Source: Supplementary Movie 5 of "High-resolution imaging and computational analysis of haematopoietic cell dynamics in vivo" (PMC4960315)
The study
The authors use confocal microscopy to film blood-forming cells in the bone marrow of the skull (calvarium) of living, anaesthetised mice, and write software to track single cells relative to parts of their surroundings.

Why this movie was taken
It tests multicolour imaging in which the signalling status of the host tissue is marked while donor cells are followed. Whole bone marrow cells from dsRed mice (red) were transplanted into recipients that carry CFP (blue, labelling the host tissue) and a transgenic Notch reporter, TNR (green, GFP made mainly in cells responding to Notch signalling). It is a single three-colour view taken with a 20x objective. The printed clock runs from 00:00:00.000 to 02:39:42.634 (h:min:s) over 361 frames, which works out at about 27 s per frame if evenly spaced. Scale bar 80 µm (axes at lower left). The time since transplantation is not stated for this movie, and no individual structures are labelled in the frames.

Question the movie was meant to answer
Where are the transplanted cells relative to the Notch reporter signal in the host tissue, and what do they do over time?

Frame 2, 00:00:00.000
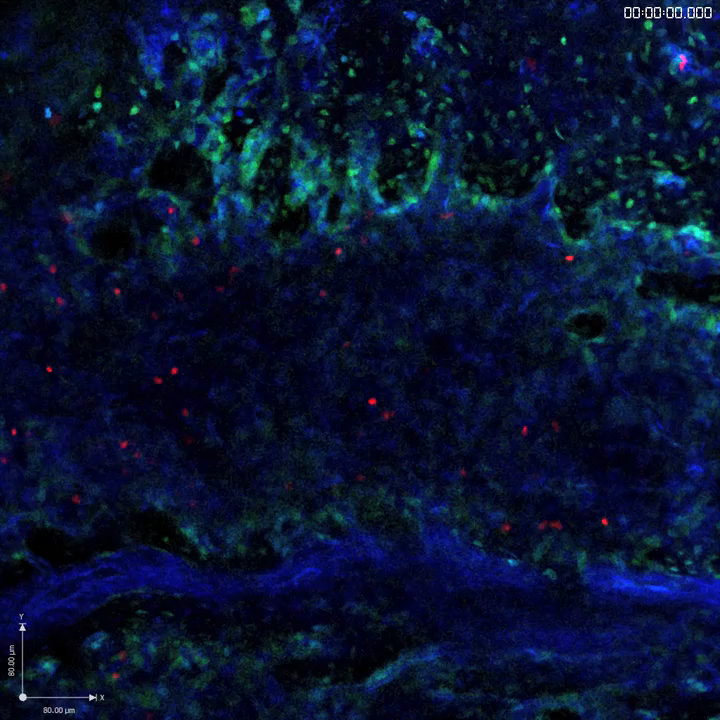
Blood-forming cells in skull marrow live among vessels, stromal cells and bone-lining cells, which supply adhesion and signals that help control whether they stay, divide, mature or leave. Notch is a contact signal: a ligand on one cell triggers enzymes to cut the receptor on its neighbour, freeing a fragment that switches on target genes. In this host, TNR turns that response into GFP; because GFP is long-lived, it records recent signalling rather than moment-to-moment activity. CFP marks host tissue, while dsRed marks donor whole-marrow cells, a mixture of mature blood cells, progenitors and rare stem cells. Donors carry no TNR, so the reporter describes their surroundings, not their own Notch state.

At the start, the host is strongly patterned. TNR is brightest along the tissue border and its projections, probably bone-lining or perivascular cells. Beyond it, small, separated TNR-positive cells in a dark matrix look like osteocytes in bone. A fibrous CFP-rich band, perhaps a skull suture, bounds the opposite edge. Unlabelled, rimmed cavities may be vessel lumens or fat cells.

Donor cells are scattered, mostly singly, through the TNR-poor interior, probably marrow. A few lie beside the TNR-rich border, one of them elongated, and a few more lie beyond it, including one against a CFP-rich patch within the bone-like tissue. The movie will test whether they crawl, stay put or approach these signalling regions; one frame cannot show this.

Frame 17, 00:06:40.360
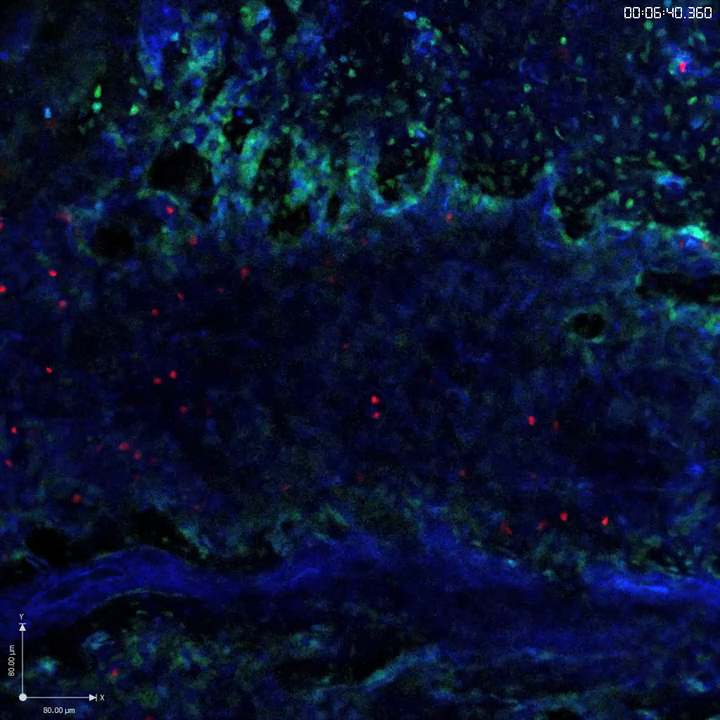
The donor cells already behave as a mixed population: most hold their positions, a few crawl, and at least one is carried past, as expected of whole marrow, where adhesion anchors some cells, actin-driven migration moves others and blood delivers more. Several in the interior barely shift in nearly seven minutes, whereas others move roughly 10-15 µm, about 2 µm/min. Two neighbours near the middle change their relative position; both were present at the start, so this is not a division.

The fastest passes through TNR-poor marrow at 00:53. It appears in one frame only, smeared into a streak about 40 µm long, and is absent 27 s before and after. A cell drawn out like this within one scan moves far too fast to crawl, so it was probably in flowing blood. The donor beside the TNR-rich border is quick too: it shifts about 25 µm along the border in 80 s and is gone by two minutes, perhaps also within a vessel. Further along the border, donor signal appears beside a strongly TNR-positive patch and persists. The elongated border cell becomes more compact but stays put, so it changes shape without leaving.

The TNR pattern stays stable, as expected for long-lived GFP. These different border behaviours give no evidence yet of attraction to Notch-responding tissue.

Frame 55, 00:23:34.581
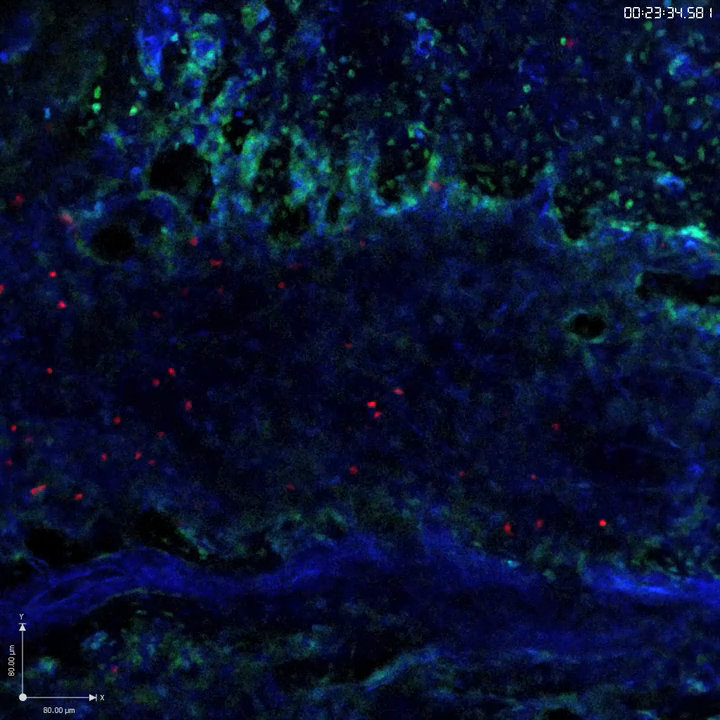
The donor population separates further into anchored cells and migrants, and one migrant now enters Notch-responding tissue. A donor at the border lingers for several minutes, then moves into the base of a TNR-rich projection between bone-lined spaces, roughly 35 µm in all at about 2 µm/min, suggesting active crawling over stroma or along vessels. Attraction is unproven. Of two donors beside the strong TNR patch, the brighter vanishes while the other stays near it, slipping about 20 µm along the border.

In the TNR-poor interior, one donor can be followed almost frame to frame from about 15 minutes as it heads toward the central pair, covering roughly 80 µm in eight minutes. In resting marrow, the mobile minority of neutrophils average about 1.5 µm/min, rising to about 5 µm/min after G-CSF (PMC7683517), so 10 µm/min is fast; crawling along a vessel wall would suit it, though the vessel is unlabelled. In the pair, the brighter cell stays put while its companion strays about 25 µm and returns by 23 minutes, so it explores rather than being held. Several donors elsewhere hold position within a cell diameter, so adhesion or confinement probably retains them. The host TNR pattern is unchanged, so the donors, not the reporter, are what moves on this timescale.

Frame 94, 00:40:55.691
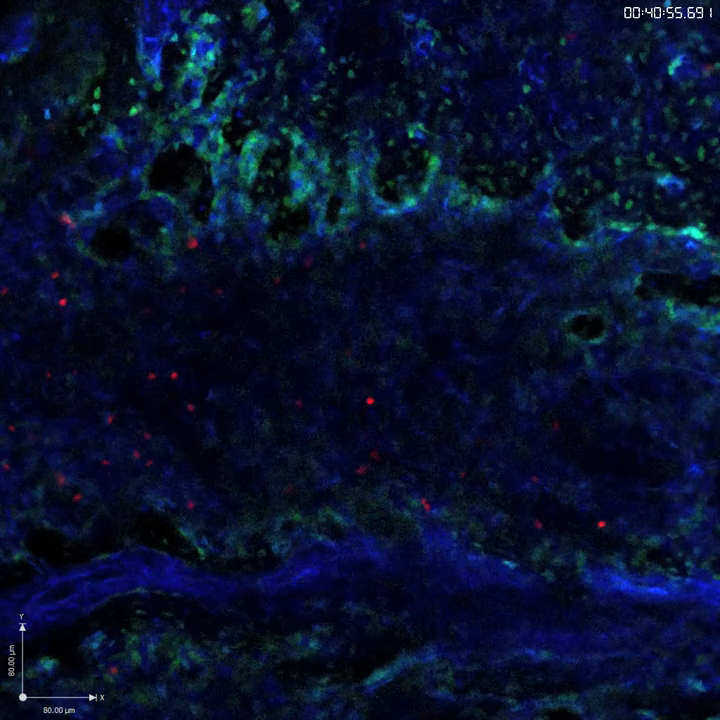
Migrants pass both through Notch-responding tissue and past anchored donors without settling. The one at the base of the TNR-rich projection stretches along it, reaches its tip by about 32 minutes, then continues past and fades from the optical plane after 35 minutes. This covers roughly 45 µm in nine minutes, about 5 µm/min, faster than its approach. The elongation suggests crawling along a stromal or vascular track. Its departure argues against stable retention there.

In TNR-poor marrow, the interior migrant reaches the central pair by about 25 minutes and dims as it draws level. From 27 minutes a donor leaves on the far side along much the same line, covering about 100 µm in twelve minutes. Its similar speed makes it probably the same cell slipping past, though an exchange with another cell is possible. At about 28 minutes a donor signal also steps some 230 µm along this line in under a minute, in three successive frames. If that is one cell, only flow explains it, so the line is probably a vessel. The companion of the central donor meanwhile moves off the other way, about 40 µm by 36 minutes, while the central donor keeps its place.

Near the opposite marrow edge, an elongated donor appears and shifts along the boundary, while a nearby compact donor stays anchored. Host TNR remains stable, giving no sign that these short encounters alter recorded Notch signalling.

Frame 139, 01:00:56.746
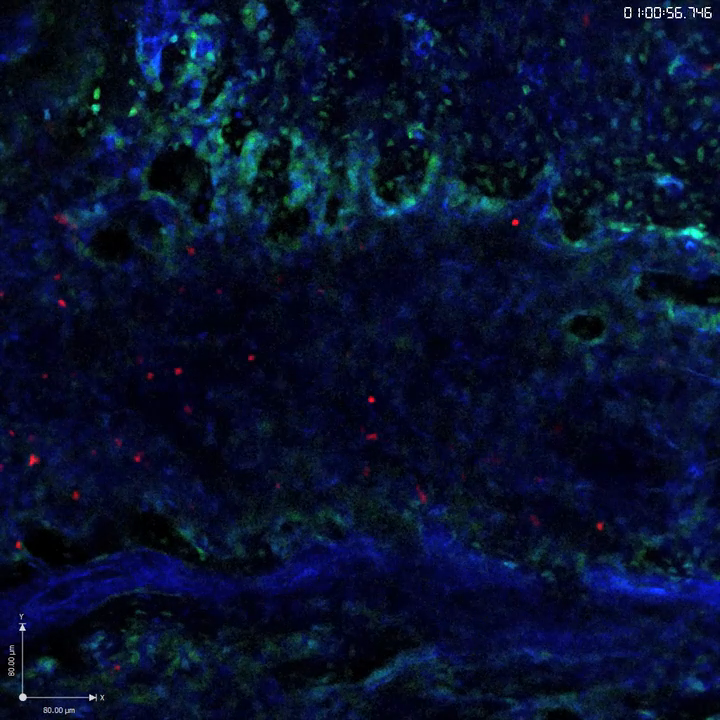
Donor cells keep exchanging between the imaged layer and the blood or tissue around it, while a resident set stays anchored. The most telling event is in TNR-poor marrow: between about 00:44 and 00:47 a compact donor signal appears at successive places along one line across almost the whole field, some 480 µm in under three minutes with one brief stop. If this is one cell, it is far too fast to crawl, and the line, already used by an earlier migrant, is probably a vessel. A slower donor, probably the one that passed the central cell, pauses near 00:43-00:45, then creeps a further 70 µm the same way before fading at about 00:55.

At 01:00:30 a bright, rounded donor appears just on the marrow side of the TNR-rich border, where none was visible 27 s before. Full brightness at first sight suits delivery by flow better than a slow climb into focus. Being near Notch-responding tissue does not show that it was attracted there.

Elsewhere, the bright central donor and several interior cells hold position throughout these 20 minutes. The elongated donor at the opposite marrow edge stays within roughly 20 µm while changing shape, so it is probing locally rather than travelling. Another donor beside a cavity along that edge appears at about 45 minutes and remains. Donors therefore linger in TNR-poor places too, while host TNR remains unchanged, so Notch response alone does not predict retention.

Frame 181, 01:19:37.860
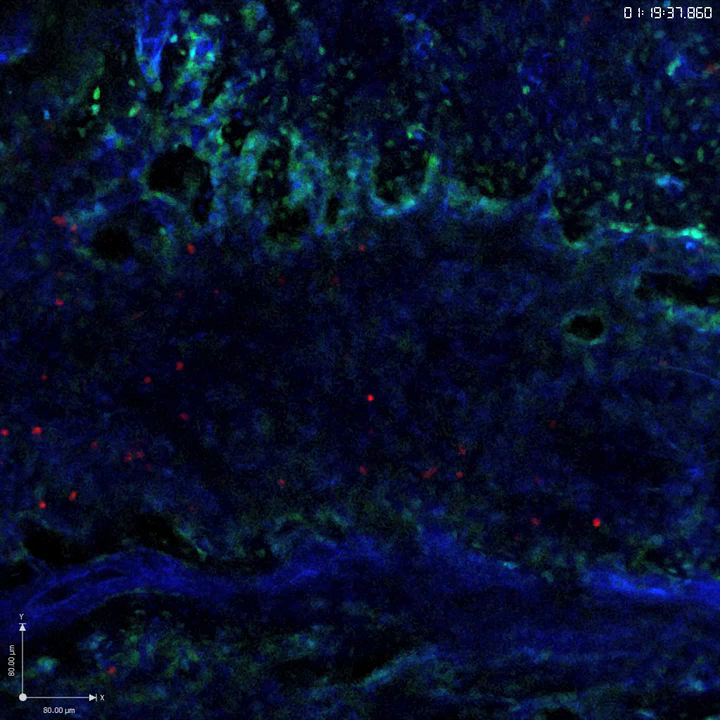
The donor that arrived at the TNR-rich border proves to be a brief, fast visitor. It stays almost still until about 01:02:17, then advances some 80 µm along the border in the next 53 s, rests again for about a minute and is gone by 01:04:30. Its unchanged size and brightness from frame to frame make this one cell. About 90 µm/min with stops is much faster than marrow crawling and suits arrest and rolling in a vessel; a cell the authors identify as rolling in a companion movie covers about 37 µm/min. Notch-responding tissue did not hold it.

At the opposite edge, the elongated donor probes locally until about 01:13, then crawls continuously into the marrow, roughly 35 µm in four and a half minutes, where two other donors lie nearby. The donor beside a cavity along that edge fades by about 01:12. A different, rounded donor sweeps past the cavity from 01:18, about 55 µm in under two minutes, and lies about 50 µm from the lost cell at the end.

The bright central donor and another near the opposite edge still barely move, so retention is cell-specific. Host TNR remains stable despite this turnover.

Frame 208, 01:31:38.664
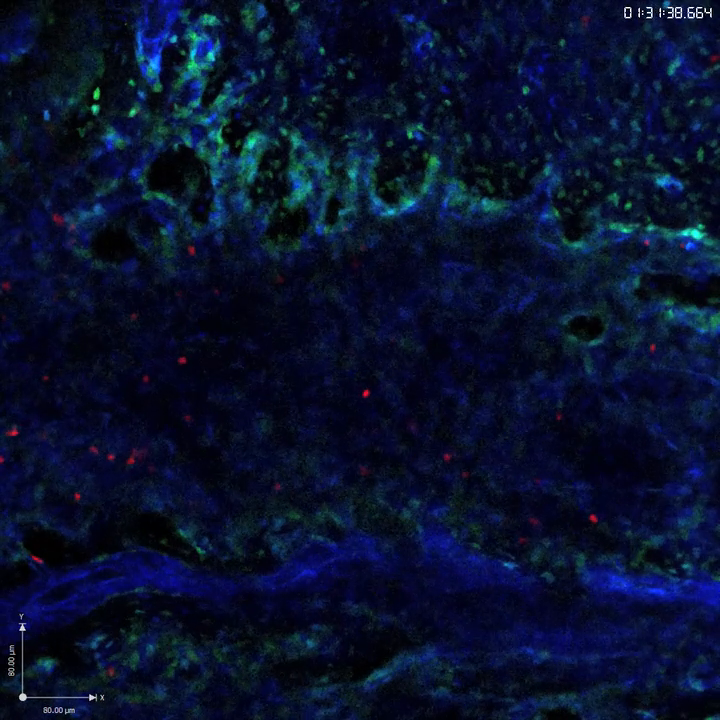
Donor cells are both held and exchanged, and retention is visible even beside Notch-responding tissue. At the TNR-rich border, one donor and a small group farther along shift by only a few micrometres over 12 minutes. The earlier brief visits therefore do not mean that this border cannot hold donors, although nothing here shows that Notch signalling is the tether. The bright central donor, in TNR-poor marrow, moves about 7 µm and lengthens slightly, as a tethered cell probing its surroundings might.

At the opposite edge, a donor appears beside a cavity by about 01:25 and becomes clearly elongated along its rim, advancing roughly 25 µm in the last five minutes. About 5 µm/min suits leukocyte crawling along a wall, though the frames do not show which side of it the cell is on.

In the interior, a donor first seen at about 01:25 moves in jerks: it rests, hops about 18 µm within 27 s, rests for four minutes, hops about 25 µm and is gone by the end. Long stops between abrupt steps suggest a cell that catches and releases in a vessel rather than one crawling steadily. Another donor, near an isolated cavity with a TNR-positive rim, is already dimly present before this one leaves, so it is a different cell. Host TNR remains unchanged.

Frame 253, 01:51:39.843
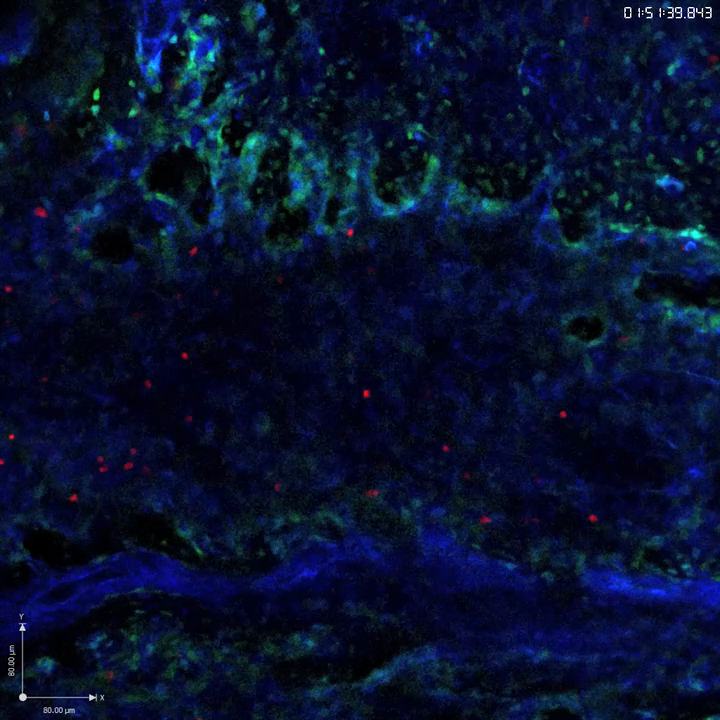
Retention in this marrow proves reversible: a donor held beside Notch-responding tissue now leaves its place. The larger donor in the border group I described as nearly still stays put until about 01:42, then shifts roughly 15 µm away from the TNR-bright patch in ten minutes. At about 2 µm/min this fits slow crawling after adhesion loosens, though the trigger is invisible. Its neighbour along the border changes shape but holds its ground, so release is cell-specific. In the last frame a bright donor appears at the border where none lay 27 s earlier; so sudden an arrival suggests flow more than crawling.

Beside the isolated cavity, whose rim carries TNR signal, a donor wanders within about 30 µm, repeatedly stretching and rounding up and fading for a time near 01:49. It explores Notch-responding tissue without leaving or settling.

At the opposite edge, the donor crawling along the cavity rim is gone by about 01:38, while another appears and creeps roughly 20 µm over 13 minutes. A loose cluster in TNR-poor marrow rearranges without dispersing; its apparently separating cells could be divided daughters or former neighbours. The central donor stays anchored but rounds up, and host TNR remains unchanged.

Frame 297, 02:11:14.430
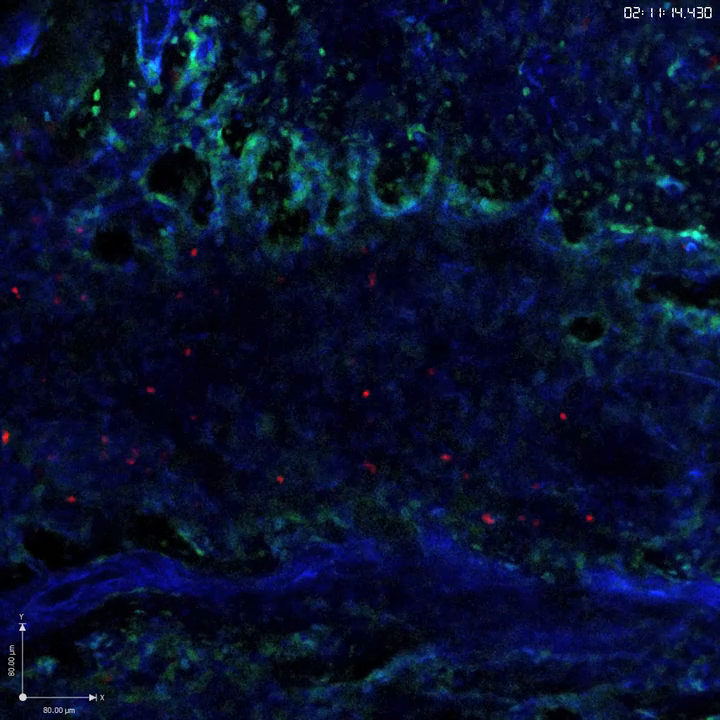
Some donors stay at the Notch-responding border while others only pass it. The donor just on its marrow side barely moves throughout. The bright one seen at 01:51:39 is gone from that spot by the next frame; two similar spots then appear farther along the marrow edge in the next two frames, so it was probably swept past in a vessel. Another bright donor lights up beside the border for a single frame at 02:05:53. The larger donor that I said was leaving slowly dims nearly in place, probably sinking to another depth; a slight focus shift could contribute, since nearby CFP-marked host tissue also changes.

The donor beside the isolated cavity creeps along its TNR-positive rim, about 45 µm in eleven minutes (4 µm/min), and fades after about 02:01. Like the earlier migrant on the projection, it follows Notch-responding tissue without settling there.

In TNR-poor marrow, a donor appears about 70 µm from the anchored central cell by 01:54. It then stretches and rounds up within roughly 25 µm, suggesting local probing. Toward the opposite edge, one donor lengthens, then shortens without leaving, while another creeps about 30 µm inward (1-2 µm/min). The loose cluster is now sparser and dimmer, so its cohesion was temporary, and nothing confirms that they were daughters. The TNR pattern is unchanged.

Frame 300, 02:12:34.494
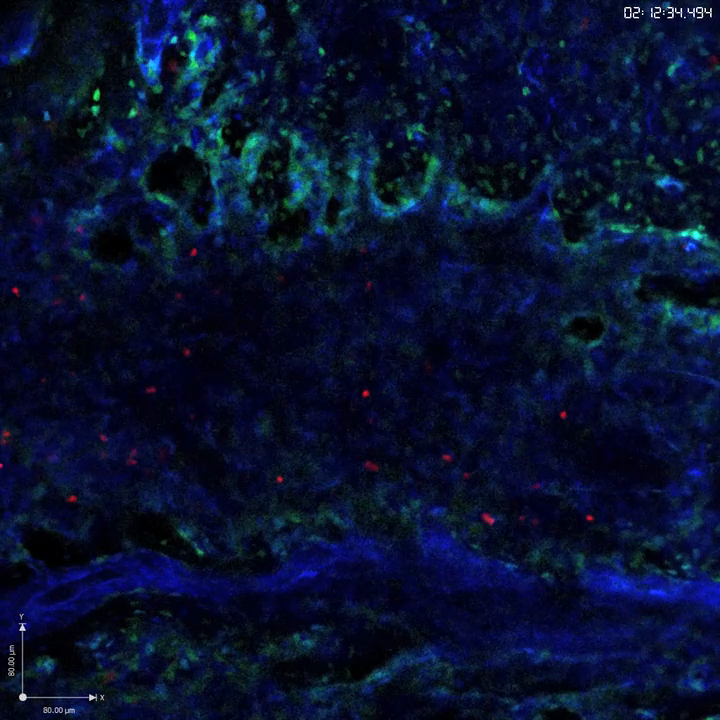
Over these 80 seconds most donors stay anchored, including the central cell and the one just on the marrow side of the TNR-rich border. This is too short for slow crawling to carry them far, so their stillness mainly confirms that they are not carried by flow.

A few cells remain active. An elongated donor in the marrow below the border becomes compact at its deeper end, as a crawling cell does when it draws in its rear, so it has probably taken a short step away from the border; some dimming suggests it also moves slightly in depth. Another, deeper in TNR-poor marrow, lengthens without leaving its site. At the marrow's lateral limit of view, one bright donor dims in place while a second, about 30 µm away, brightens; the second site has held a donor on and off since the start, so these are two cells changing depth rather than one fast cell.

Deep in the TNR- and CFP-rich tissue beyond the border, a dim donor shifts about 10 µm in 80 s along the edge of a dark space and becomes clearer. This looks like crawling through Notch-responding tissue, though it is still faint. Host TNR is unchanged.

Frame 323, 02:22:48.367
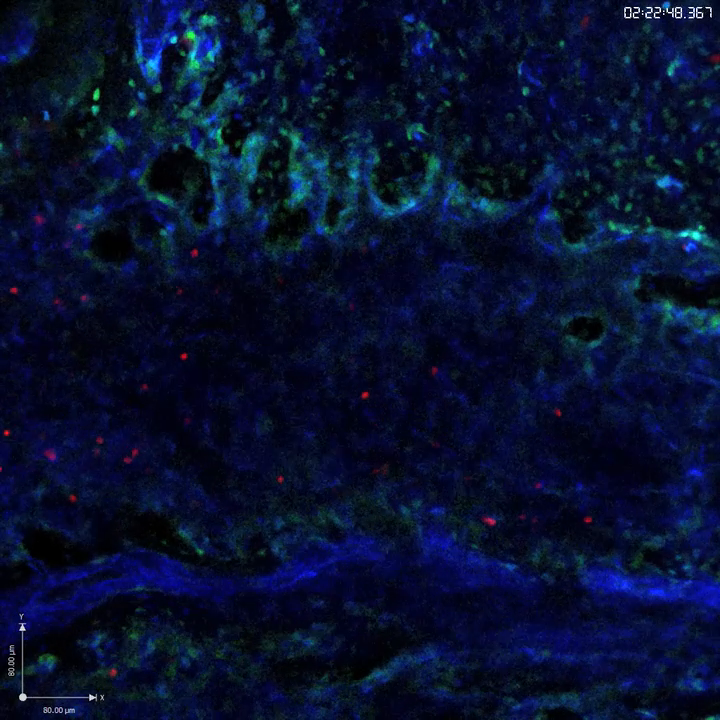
Adhesion or confinement still dominates: over ten minutes the central donor and the one at the TNR-rich border move no more than about 2 µm, and two other interior donors only 6-7 µm. Holding position this long says more about retention than the previous 80 seconds could.

Deep in the border tissue, however, the faint donor proves to be a migrant. It crosses the dark space at about 8 µm/min, reaches a small host patch carrying both CFP and TNR by 02:16, overlaps it for three to four minutes, then slips about 15 µm on and fades by the end. It therefore touches or passes over Notch-responding host cells without staying, and their TNR does not visibly change afterwards.

The donor crawling away from the border covers roughly 30 µm more at about 3 µm/min before dimming. At the border, the larger donor that had faded brightens again within a few micrometres of where it was lost, so it had stayed and probably only changed depth; a donor beside a dark cavity also dims and recovers in place, and another brightens beyond the CFP-rich band at the opposite edge. Slight focus shifts could contribute to all three. In TNR-poor marrow, the bright elongated donor shifts about 15 µm, then thins and dims. Host TNR remains stable.

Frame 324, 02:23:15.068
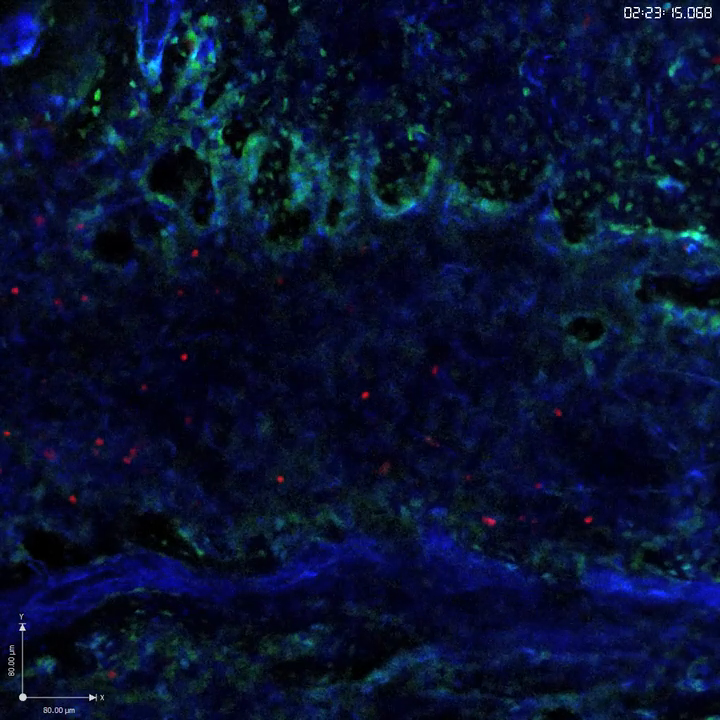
Over these 27 seconds the marrow itself shifts slightly in depth at one end, and the donor cells mostly ride along with it. At the TNR-rich border there, a CFP-marked structure brightens while the bright TNR patch around the nearby projection thins and changes outline. Making or losing GFP takes far longer than this, so the tissue has probably moved through the optical plane, perhaps with breathing or relaxation, rather than changed its Notch response. Donors and a dark cavity in that region move together by only 1-2 µm, which is passive displacement, while the central donor stays fixed.

The donor beyond the CFP-rich band, which had just become clear, now dims in place. In TNR-poor marrow, the thinned, elongated donor becomes a little clearer near its old site, and a faint neighbour also sharpens. This favours my reading that the elongated cell had slipped out of plane, but some earlier in-place brightening and dimming near the border may likewise reflect tissue movement, not migration in depth.

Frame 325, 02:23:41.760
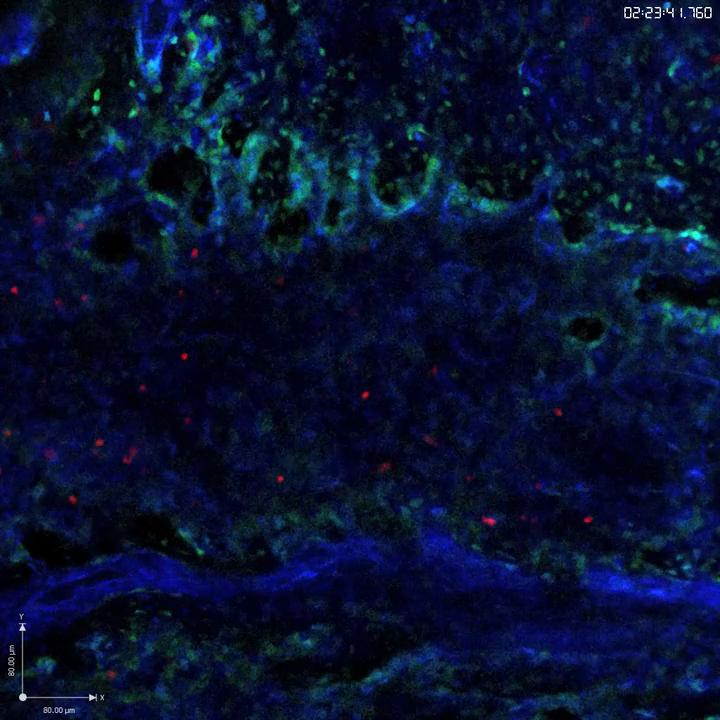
The donor cells hold their places while the marrow around the TNR-rich border is still settling slightly in depth. Donors on both sides of the cavities there, and the anchored central cell, stay within about 1 µm over these 27 seconds. Meanwhile a CFP-marked host structure farther into the border tissue dims, a small host patch carrying both CFP and TNR signal appears near it, and TNR around the projection weakens relative to CFP. Neither reporter protein could be made or lost this fast, so different host cells are probably passing through the optical plane, and Notch activity need not have changed.

In TNR-poor marrow, one faint donor sharpens in place while two others dim in place, again probably through small focus differences. One irregular donor, or a touching pair, looks slightly more spread, possibly local probing, but the change is too small to call migration or division. No donor clearly arrives, leaves or moves toward Notch-responding tissue.

